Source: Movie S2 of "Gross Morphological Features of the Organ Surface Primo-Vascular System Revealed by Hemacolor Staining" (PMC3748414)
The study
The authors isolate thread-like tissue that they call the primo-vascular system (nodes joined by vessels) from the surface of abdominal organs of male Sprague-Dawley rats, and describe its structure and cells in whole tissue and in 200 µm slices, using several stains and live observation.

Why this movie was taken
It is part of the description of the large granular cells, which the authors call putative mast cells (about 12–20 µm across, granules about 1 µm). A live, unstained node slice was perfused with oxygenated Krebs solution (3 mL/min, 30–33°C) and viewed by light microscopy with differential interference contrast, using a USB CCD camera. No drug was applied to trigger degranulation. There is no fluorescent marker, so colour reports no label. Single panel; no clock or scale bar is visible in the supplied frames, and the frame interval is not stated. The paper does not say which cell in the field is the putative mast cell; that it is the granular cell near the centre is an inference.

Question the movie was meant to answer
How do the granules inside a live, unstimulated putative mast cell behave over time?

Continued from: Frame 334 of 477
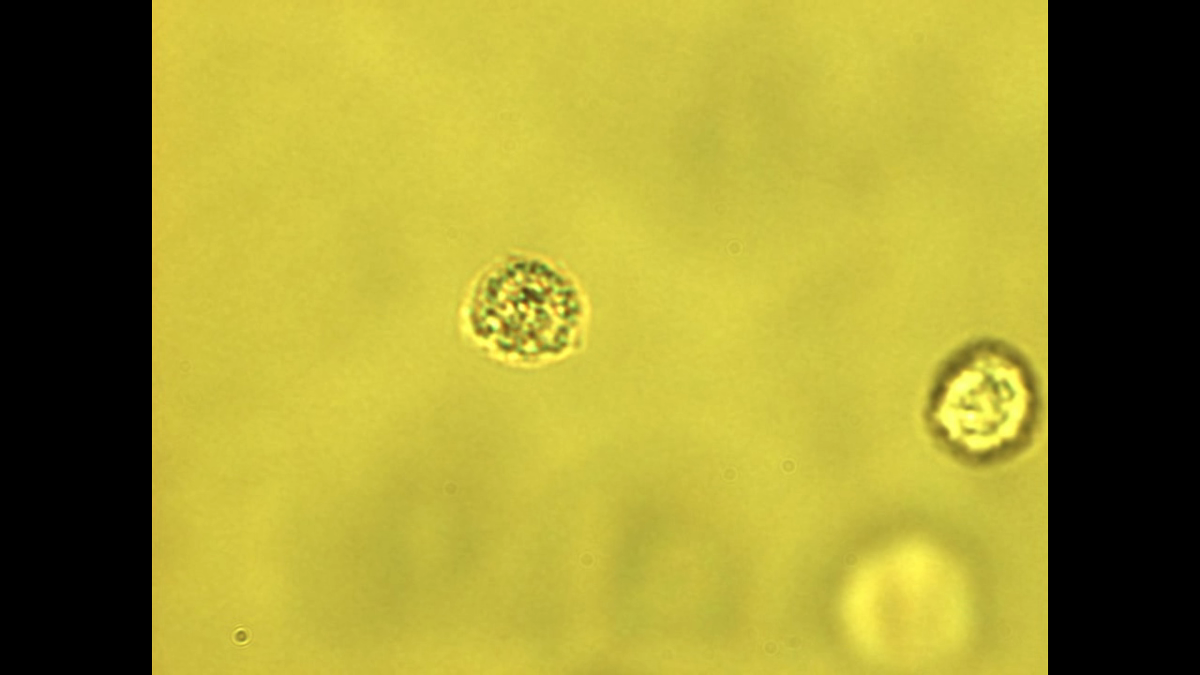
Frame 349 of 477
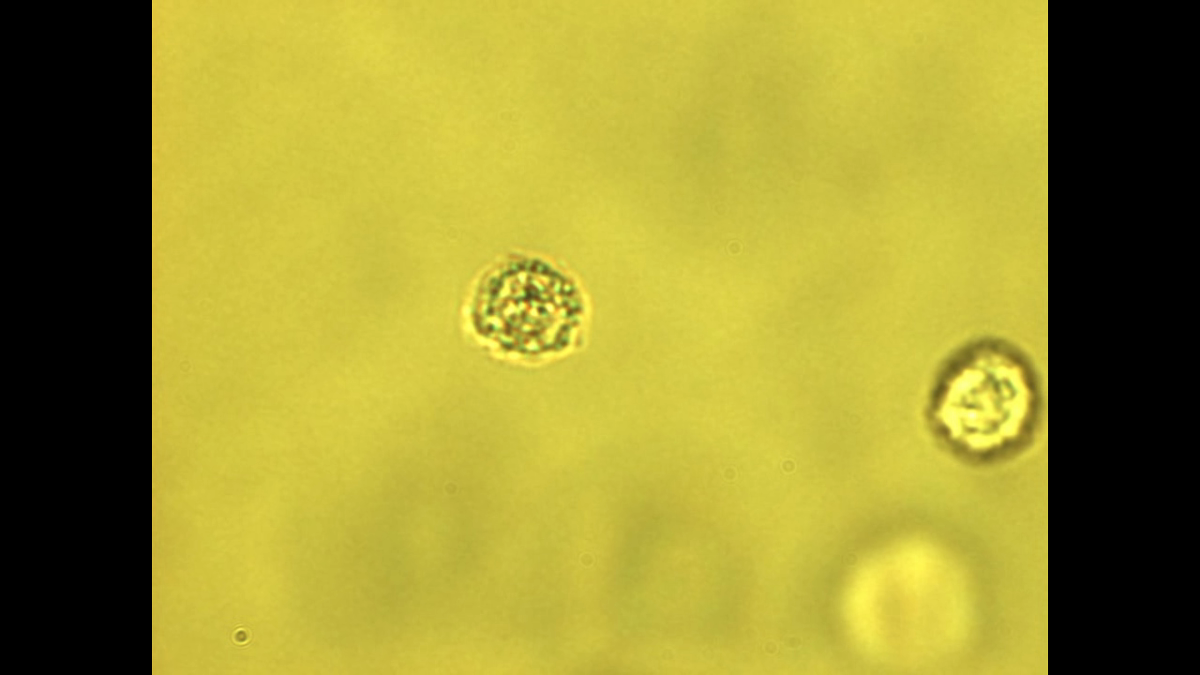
The putative mast cell keeps mixing its interior granules and still shows no release. The dark spot at the cell's middle changes from a broad patch to a narrower, more upright one, and bright and dark granules around it now form a looser ring. The bright-centred gap inward of the edge cluster persists and changes from a compact spot to a curved shape as dark material shifts around it. A space that lasts while its borders move could be granule-poor cytosol or a vacuole, and neither can be excluded.

Lower in the cell, clearer cytosol now separates some interior granules from the peripheral band, which keeps its overall arrangement. That again suggests the rim granules are more confined, probably by crowding or cortical actin. All the cells shift sideways together by a small amount, a passive movement of the preparation, and the neighbouring cell's internal pattern stays steady. The granular cell's outline holds, and no granule appears outside. Confined random motion remains enough, without excluding brief motor-driven steps.

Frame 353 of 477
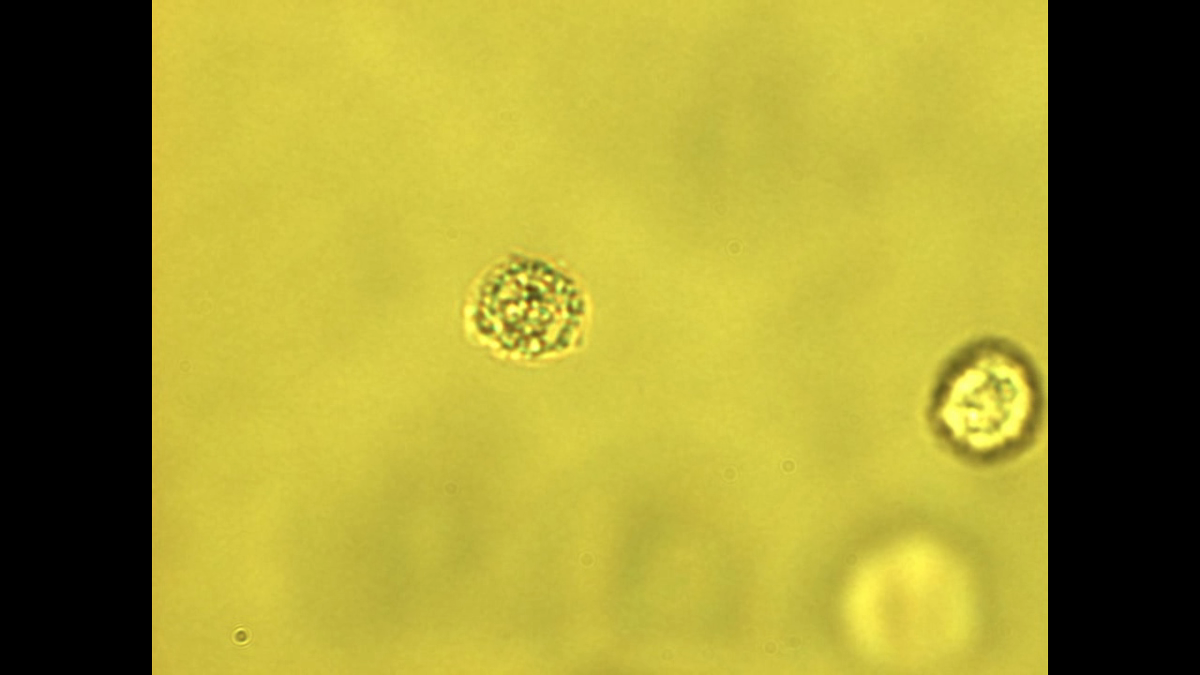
The putative mast cell retains its granules, but the abrupt change in its appearance at the end of these four frames comes mainly from a shift in focal depth. In a single step at frame 353 the granules look finer and more separate, with bright points and dark borders, and the clear margin becomes thinner. The out-of-focus neighbour's internal detail changes at the same moment, after staying almost constant for more than 350 frames, so one optical cause fits better than granules rearranging in two cells at once.

The new view therefore shows a slightly different level of the same store. It does not show that granules emptied, swelled or moved from the membrane, and the thinner margin does not mean that the cell shrank. The dark spot at the cell's middle remains recognisable, so the plane has moved only a little. Both cells also shift sideways together, which again points to movement of the preparation relative to the microscope. The overall outline and bulge persist and no granule appears outside.

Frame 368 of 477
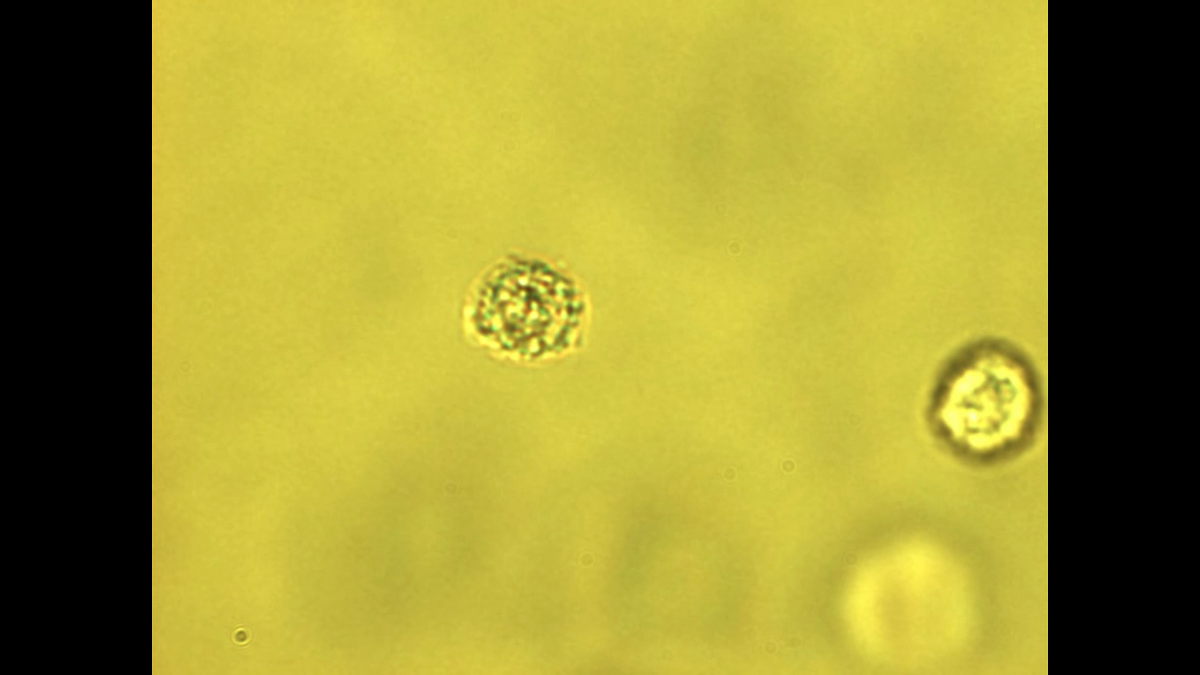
The putative mast cell goes on reshuffling its granules in place and keeps its store, seen now at the slightly different depth reached at the start of this interval. The interior texture changes from image to image, but bright points with dark borders remain about as numerous throughout, as expected if that look belongs to this focal plane and not to swollen or emptied granules. The central dark spot persists, changes shape and ends more irregular.

Beside the edge cluster a bright area strengthens around mid-interval and then fades, while the cluster itself stays recognisable. Even granules near the rim therefore seem able to shift or tilt a little out of focus. The neighbouring cell keeps its pattern over these frames, so focus is steady and the changes probably come from the granules themselves. The granular cell's outline and bulge hold, with no granule outside, so local random motion, whether thermal or driven by the cell, remains enough, with brief motor-driven steps still possible.

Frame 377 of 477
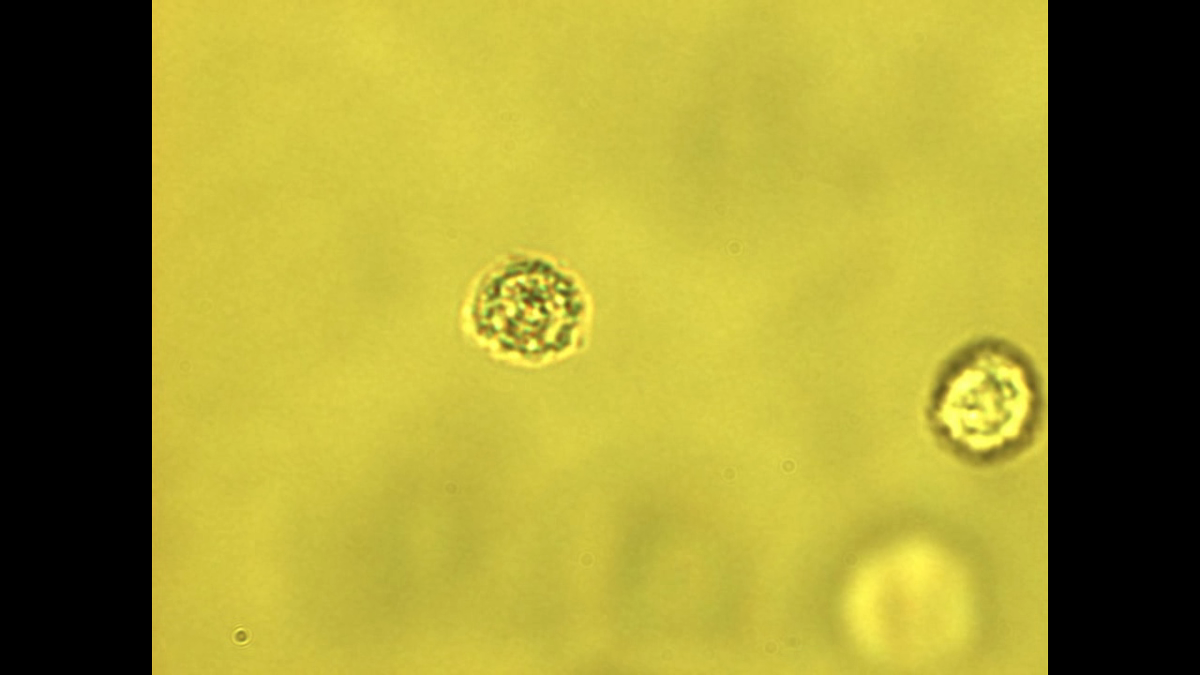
The putative mast cell keeps its store while the focal plane shifts through it, and that shift is the main event of this interval. It starts a few frames before the end and is largest at frame 377, when the granules suddenly appear as a more continuous peripheral band around a looser interior, and a bright gap separates rim from interior granules on the lower side. The neighbouring cell's internal detail changes at the same moments, and its steadiness before them shows that it does not normally vary like this.

The band is therefore better read as another optical section of the cell than as granules migrating to the rim. At this level the section may pass through a granule-rich cortex and a less crowded interior, but which part of that arrangement is new cannot be told. The clear margin also becomes brighter and broader in the same step, so it is not evidence that granules withdrew from the membrane or that the cell swelled. Before the step, the interior granules go on shifting locally, and no granule appears outside the cell.

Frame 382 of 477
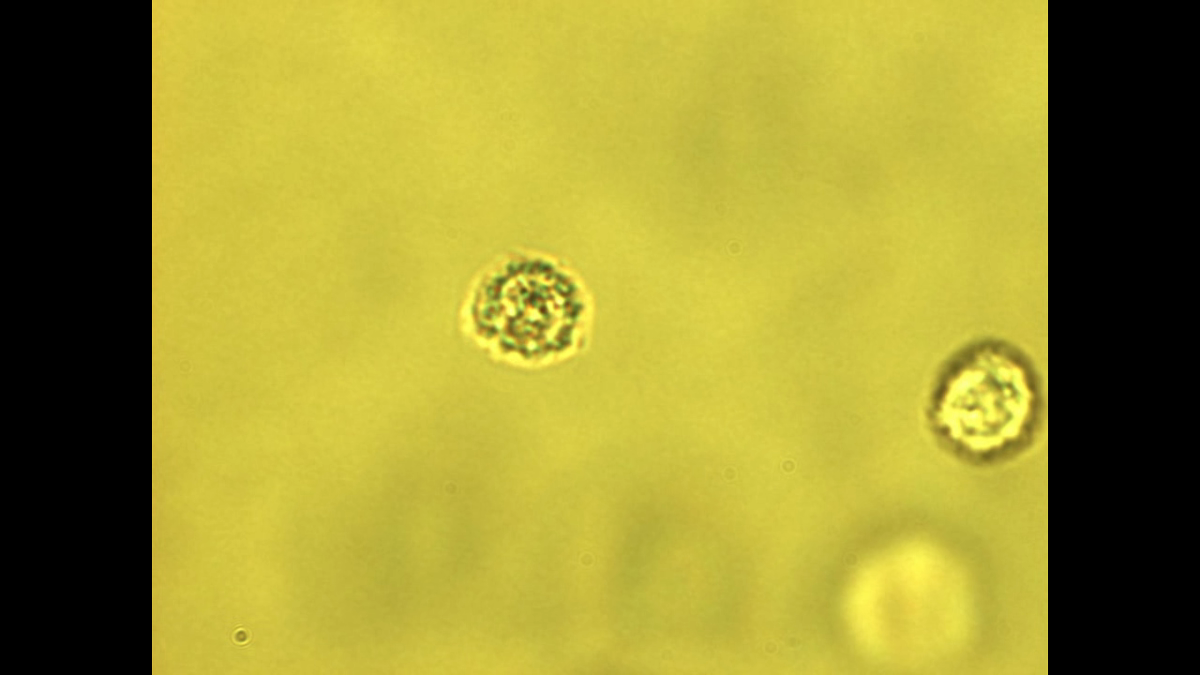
The putative mast cell keeps its store while the focal plane goes on shifting through it. The neighbouring cell's pattern changes more over these five frames than it did over the first few hundred, in the same frames (380 and 382) in which the granular cell changes, so most of what looks new here is depth. The peripheral band becomes heavier and more sharply set off from the looser interior, and the clear margin looks slightly broader. Neither shows that granules are moving to the rim or that the cell is swelling.

Within this changing view, the central dark area stays recognisable, with its dark pieces standing slightly apart from the granules around it, and the bright gap between rim and interior granules on the lower side remains. Small granule movements are probably continuing, as they do when focus is steady, but they cannot be separated from the depth change here. No granule appears outside the cell, so there is still no visible exocytosis.

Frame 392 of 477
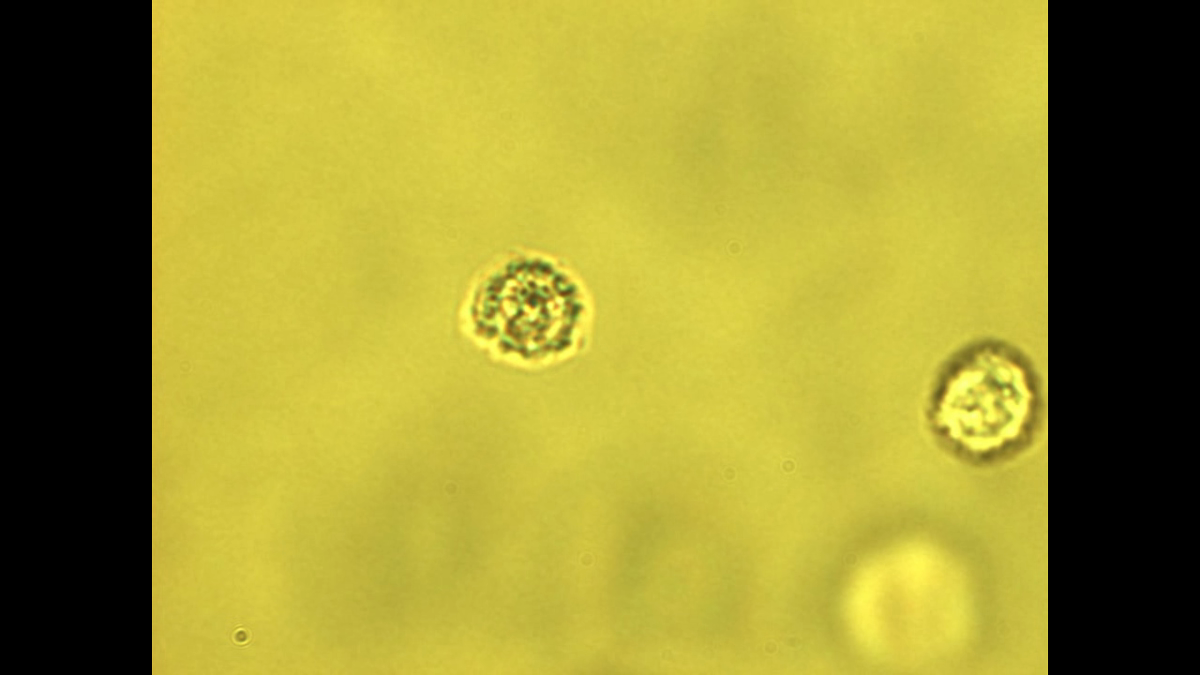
The putative mast cell keeps its store as the view settles at a new depth. One last small focus step falls at frame 385, when the neighbouring cell's pattern changes again; after that the neighbour is nearly steady and the granular cell's changes can be read as its own. The dark area at the middle looks larger and split into several pieces just after the step, then becomes smaller by the end, while bright spots between the interior granules change shape.

The peripheral band is not quite continuous: a clear break lies beside the edge cluster, and a brighter arc separates rim from interior granules on the opposite lower side. Both are already present at the start and persist, so they are features of this section of the cell more than new openings. They may be granule-poor cytosol, but they do not show that granules were lost. The local changes after the focus step again look like granules moving sideways or in depth. The outline holds and no granule appears outside, so there is no visible exocytosis.

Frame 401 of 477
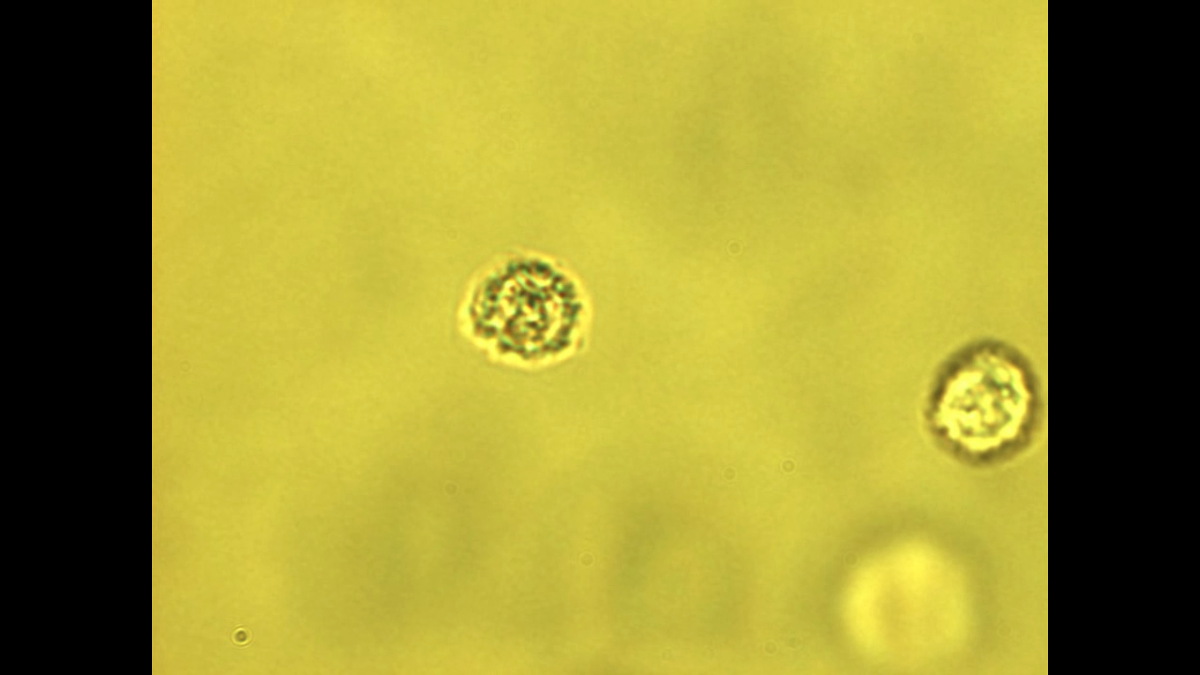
The putative mast cell keeps its store while its interior granules regroup again, mostly in the lower half. The dark area at the cell's middle changes shape, and granules below it come to look like a curved chain partly enclosing a small clearer space. With the neighbouring cell's pattern steady throughout, these changes belong to the granular cell and not to focus. They are small over so few frames, which fits granules changing neighbours or depth better than fusing into a larger compartment.

The chain could suggest granules lined up on a cytoskeletal track, but chance overlap in a crowded cell would look the same, and no granule can be followed along it. The peripheral band keeps its general arrangement, with clearer cytosol still separating parts of it from the interior. The granular cell's outline and bulge hold, and no granule appears outside, so there is still no visible exocytosis.

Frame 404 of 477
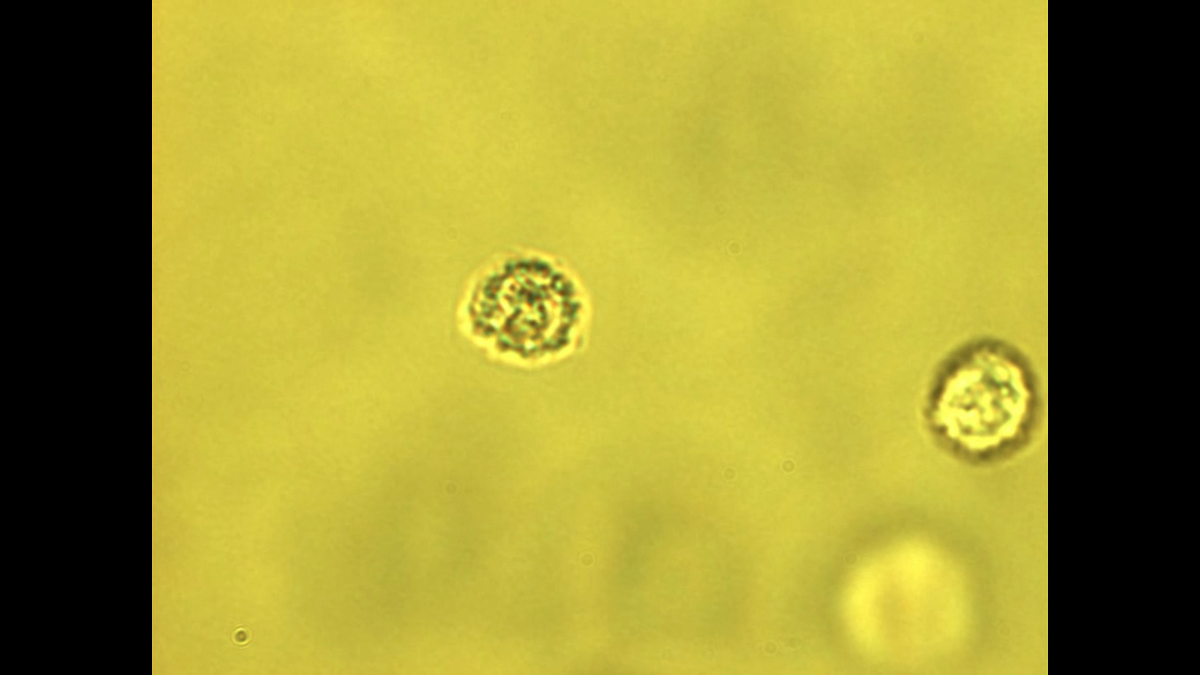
The putative mast cell keeps its store, and its granules make only slight local shifts over these three frames. The irregular dark spot at the cell's middle and the curved chain below it both remain recognisable, with small differences in how their dark pieces join. The chain's survival over so short a time does not show that granules are held on a cytoskeletal track, because crowded granules that jiggle without slipping past each other would also keep their pattern briefly.

The granular cell, its neighbour and the blurred third cell shift together in one small step with their shapes unchanged, part of the way back from the sideways displacement built up earlier. This is passive displacement of the preparation relative to the microscope, perhaps from handling or perfusion, and not cell migration. It cannot account for the small differences in granule pattern, though some may be image flicker. The peripheral band, outline and bulge hold, and no granule appears outside, so there is again no visible exocytosis.

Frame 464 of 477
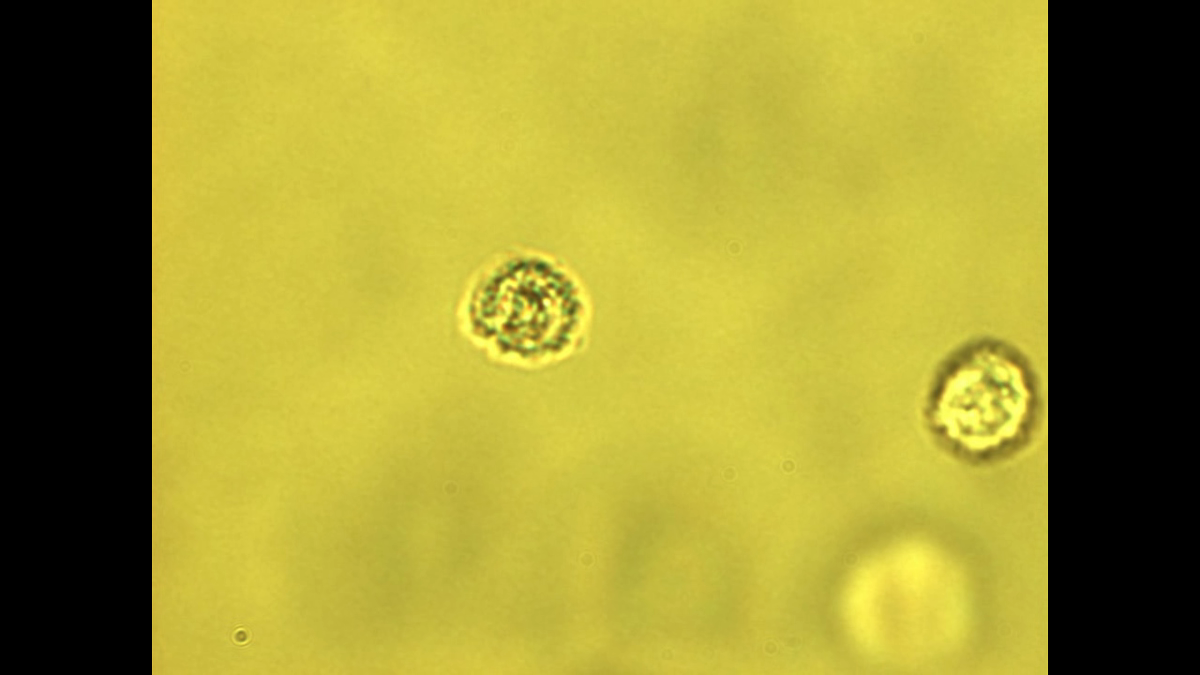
The putative mast cell still holds its store near the end of the movie, while its interior granules have mixed enough to erase the pattern seen before. The curved chain below the middle breaks up within roughly the first twenty to thirty frames, giving way to smaller dark and bright points spread more evenly; a darker patch then gathers at the cell's middle by the end. The chain was therefore a temporary arrangement, which weakens the idea of granules lined up on a stable cytoskeletal track, though brief motor-driven steps remain possible.

The clearer arc between interior and rim granules on the lower side, away from the edge notch, is more lasting: it narrows and widens but is still recognisable. Rim granules may thus be partly held apart from the mobile interior, perhaps by cortical actin, which cannot be seen here. The neighbouring cell's pattern is nearly steady, the granular cell's outline and bulge hold, and no granule appears outside, so confined mixing without visible exocytosis remains the best reading.

